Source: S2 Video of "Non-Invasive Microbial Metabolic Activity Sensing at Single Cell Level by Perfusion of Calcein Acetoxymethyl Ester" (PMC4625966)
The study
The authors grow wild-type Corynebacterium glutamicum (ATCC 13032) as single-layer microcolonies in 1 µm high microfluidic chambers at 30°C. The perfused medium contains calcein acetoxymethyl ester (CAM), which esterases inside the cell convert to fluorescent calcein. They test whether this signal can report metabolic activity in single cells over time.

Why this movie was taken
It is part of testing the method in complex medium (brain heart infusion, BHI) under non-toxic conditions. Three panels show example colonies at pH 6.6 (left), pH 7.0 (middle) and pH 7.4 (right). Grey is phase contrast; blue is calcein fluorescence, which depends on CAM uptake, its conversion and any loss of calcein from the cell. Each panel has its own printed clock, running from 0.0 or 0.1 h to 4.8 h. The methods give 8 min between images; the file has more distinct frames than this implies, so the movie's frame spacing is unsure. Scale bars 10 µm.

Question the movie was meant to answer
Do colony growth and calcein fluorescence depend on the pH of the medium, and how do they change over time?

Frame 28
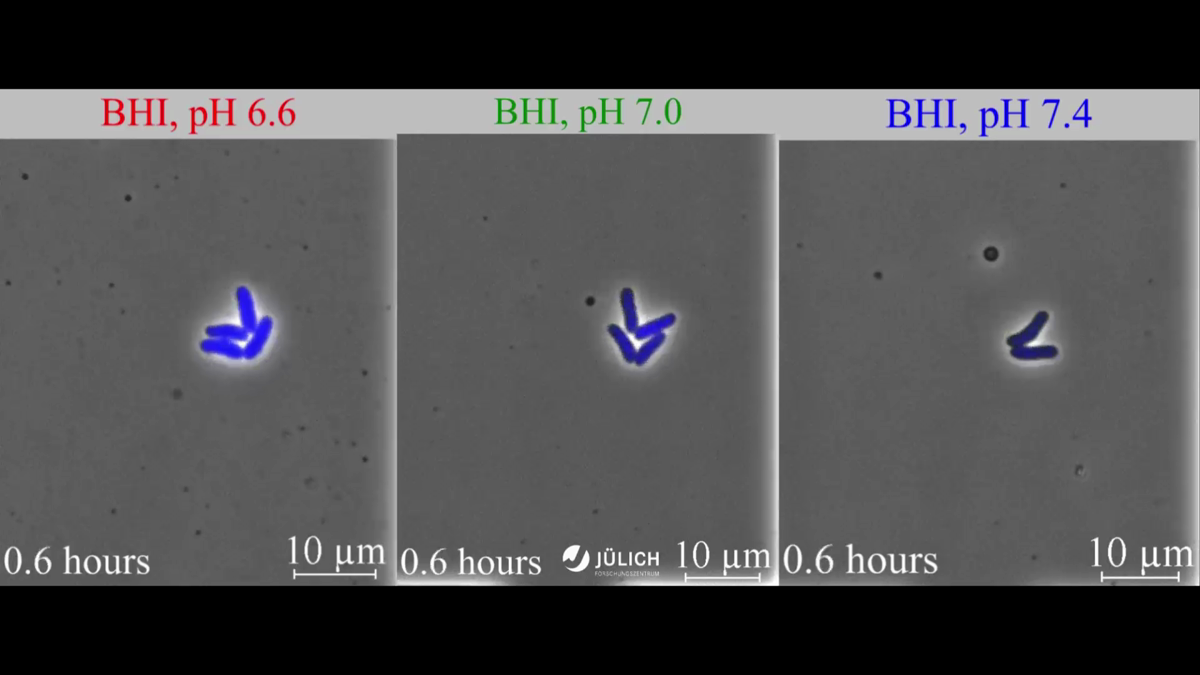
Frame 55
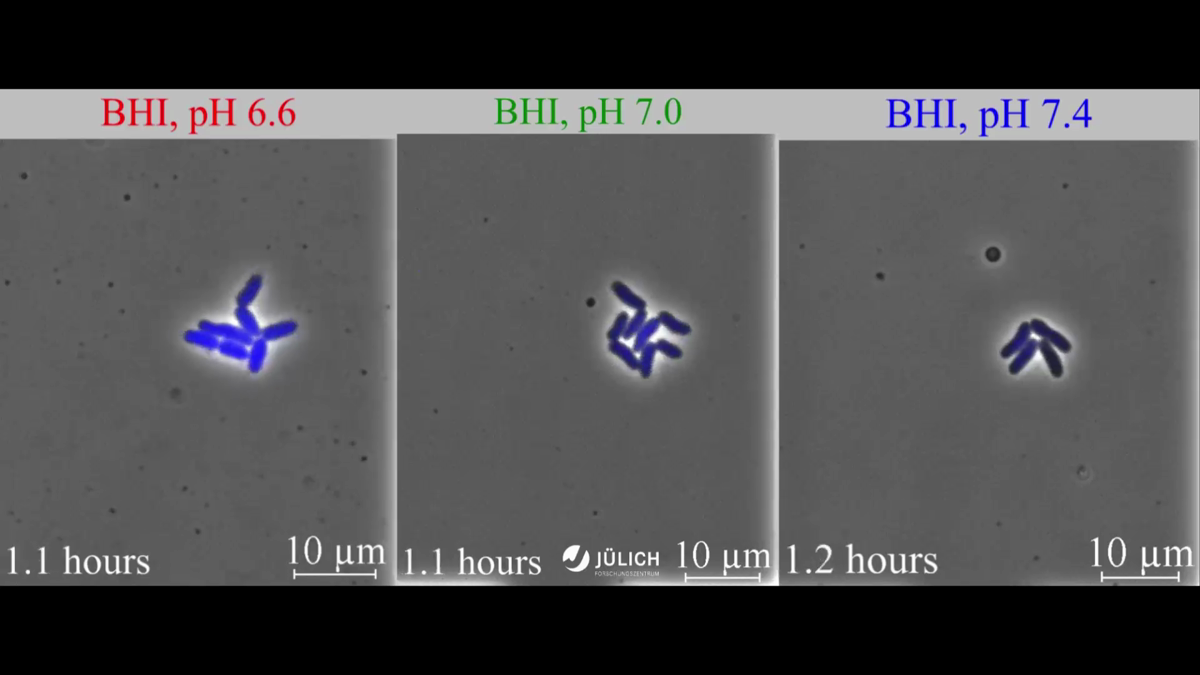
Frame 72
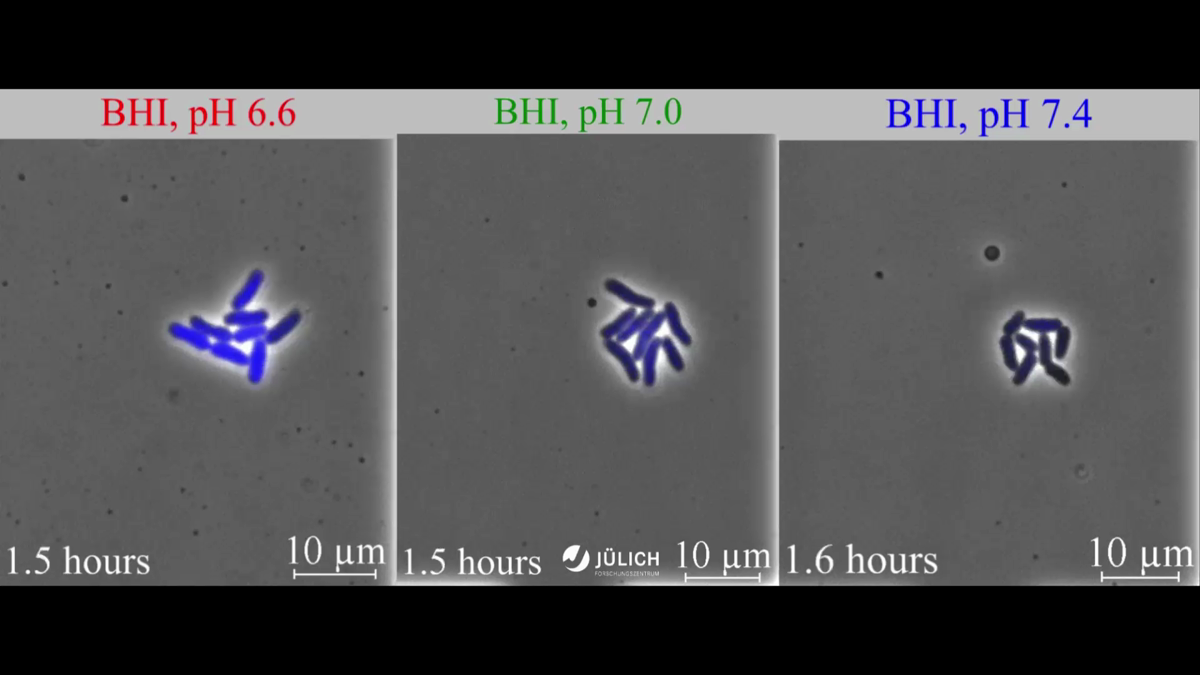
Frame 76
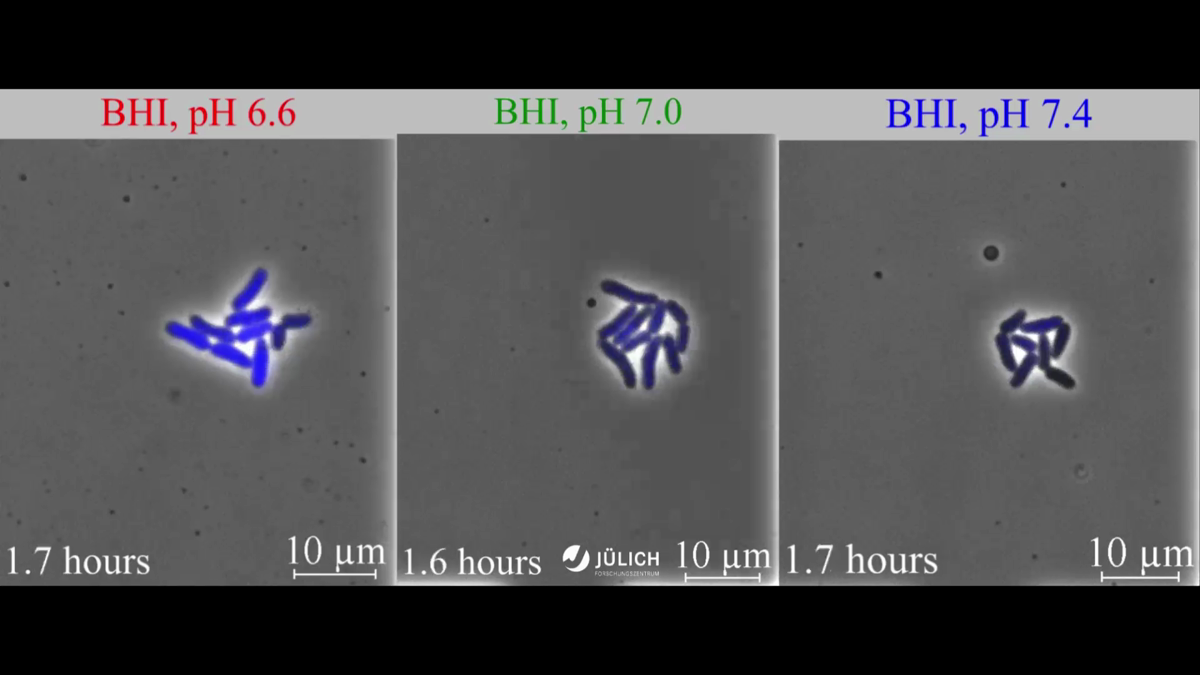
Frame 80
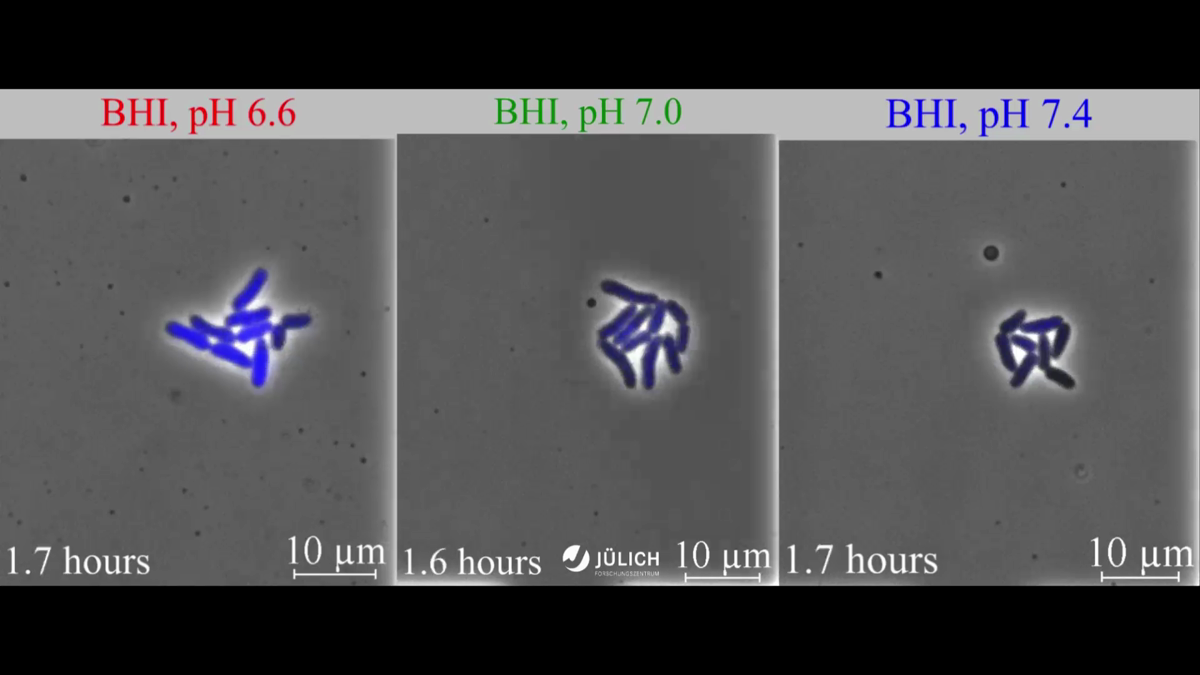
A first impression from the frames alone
Calcein drops in the image where cells snap, sometimes in only one daughter. Seen: both pH 7.4 founders dim by roughly 40% in the image showing their V-snap, with little growth. At pH 6.6 the outer daughter of the topmost pair dims on snapping while its inner sister hardly changes. Known: division partitions a dye without lowering its concentration, and C. glutamicum snaps within milliseconds. It carries mechanosensitive channels, and calcein efflux through MscL-type channels is a standard liposome assay. Inference: the snap could jolt membrane tension and briefly open such channels, or new-pole maturation could change export. Snap-triggered leakage would link cell mechanics to loss of small metabolites at every division.

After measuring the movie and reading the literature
Dye dips at division, often unevenly between sisters
In 13 of 20 filmed divisions one daughter bacterium was clearly dimmer than her sister, but the pair's total dye fell by more than 10% in only 5 of 20 and similar fading happens without division, so a sudden leak caused by the snap is not shown.

The tests that would show a snap-triggered leak (fast imaging, raw totals, channel mutants, a control dye) cannot be run here, and those that could be run mostly speak against it.

Corynebacterium glutamicum builds a septum, then splits open in a V-snap of about 10 ms. The first reader saw calcein fall in the snap image and proposed a membrane jolt.

The dimming is in the pixels, but smaller than stated. At pH 7.4 the colony's mean fell 34% and its total 21% over the snap interval. Founder A had already halved, 89 to 44, and both founders were losing total signal in the interval before. A small focus or exposure shift in that interval is not fully excluded. At pH 6.6 the topmost sisters become 105 and 177, but the mother's outer half was already dimmer and the pair's total fell only 7.5%.

Across 20 snaps in four movies, sisters were clearly unequal (ratio 0.75 or less) in 13: main 6 of 10, S5 3 of 3, S11 4 of 5, S1 0 of 2. Pair total fell by more than 10% in 5 of 20 and never by more than 25%. Inequality grew relative to the mother's halves in 7 of 10 main-movie snaps and shrank in 3. One daughter kept fading for about 40 minutes while her sister held steady; another recovered. Growing cells also faded strongly with no snap.

Against non-snapping cells in the same interval, 13 of 18 snaps were lower in total, 2 equal and 3 higher, a mean shortfall of 6.3 +/- 2.1 points. This is post hoc and hand-compiled with shared controls, and it excludes pH 7.4, which had no such controls. Blur cannot produce it. A small division-linked loss is possible in these colonies.

The best explanation is ordinary: calcein reflects conversion against active efflux, and sisters diverge once they are separate compartments. Septum timing and efflux differences are untested, and the published efflux rate, about 4% per 8 min, is too slow for the largest steps. Unequal export or display effects may add.

The source paper already says daughters have reduced mean fluorescence after division, and plots the early decline (Fig 3) and unequal siblings (Fig 8A). What is left is sister inequality in the first snapped image, for which limited searches found no direct precedent. Mechanism unsupported; modest interest.

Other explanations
1) Snap-triggered leak through mechanosensitive channels. For: combined mean falls at 12 of 12 main-movie snaps, matched total lower in 13 of 18; tension-gated channels exist in this species. Against: 15 of 20 pair totals fall 10% or less or rise (R +9%, U +9%, D +8%, S11 0 to +18%); fall begins earlier; fading continues long after. Cause untested: no channel mutant, no fast imaging. About 7%.
2) Unequal export or uptake reset in one daughter after septation. For: abrupt ratios (0.74->0.44) and later recovery of T_out. Against: 7 of 20 snaps lack a clear inequality; pole age not tracked. About 15% as cause of the step.
3) Imaging and display: clipped background offset, intensity fluctuation, neighbour glow on inner cells, mask differences. For: background excess exactly 0; pH 7.4 colony total swings 96->74->103 over f60-f78; the dust grain's darkest value rises 31->37 at the very pH 7.4 snap interval, so a small focus or exposure shift there is possible. Against: its edge gradient stays 33.2 vs 32.9 and background 93; blur simulation under 1%; sisters diverge in opposite directions. About 18%, likeliest to matter in the dim pH 7.4 panel.
4) Photobleaching: under 0.2% per image in the source; rejected.

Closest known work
Nearest: PMC4625966 (source, opened): same cells and dye, already reports dimmer daughters after division and unequal siblings. Left as new: only the one-interval, snap-aligned inequality between sisters and the separation of total from mean.
PMC4999543 (opened, passages): C. glutamicum snaps after septation in ~10 ms; no dye content.
PMC7835871 (opened, passages): tension-gated channels in C. glutamicum; passages read do not link them to division or calcein.
PMC5007472 (opened, passages): same violet calcein in C. glutamicum with propidium iodide; no snap-aligned loss in passages read.
PMC6110860, PMC9861469 (abstracts only): MscCG physiology.
Few title/abstract searches gave no direct match for uneven calcein between snapping sisters.

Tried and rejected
Could not be run: raw unclipped totals, second-scale imaging, channel mutants or osmotic support, a non-leaking control dye, pole-age tracking. Run: saturation (at most 3% of pixels); focus at the pH 7.4 snap (gradient unchanged, darkest value 31->37, a check: not fully excluded); blur or aperture loss (under 1%); same-interval controls. One settled frame per acquisition was used. First S11/S5 crops cut the colonies and were redone. S10 too dense. LL and UL left out of the matched test because cells overlap at f54. Founder-to-daughter assignment at pH 7.4 is by eye; colony totals do not depend on it. Correction to my first draft: the 18 matched snaps are 8 main, 2 S1, 3 S5, 5 S11, and S1 does not show unequal sisters.

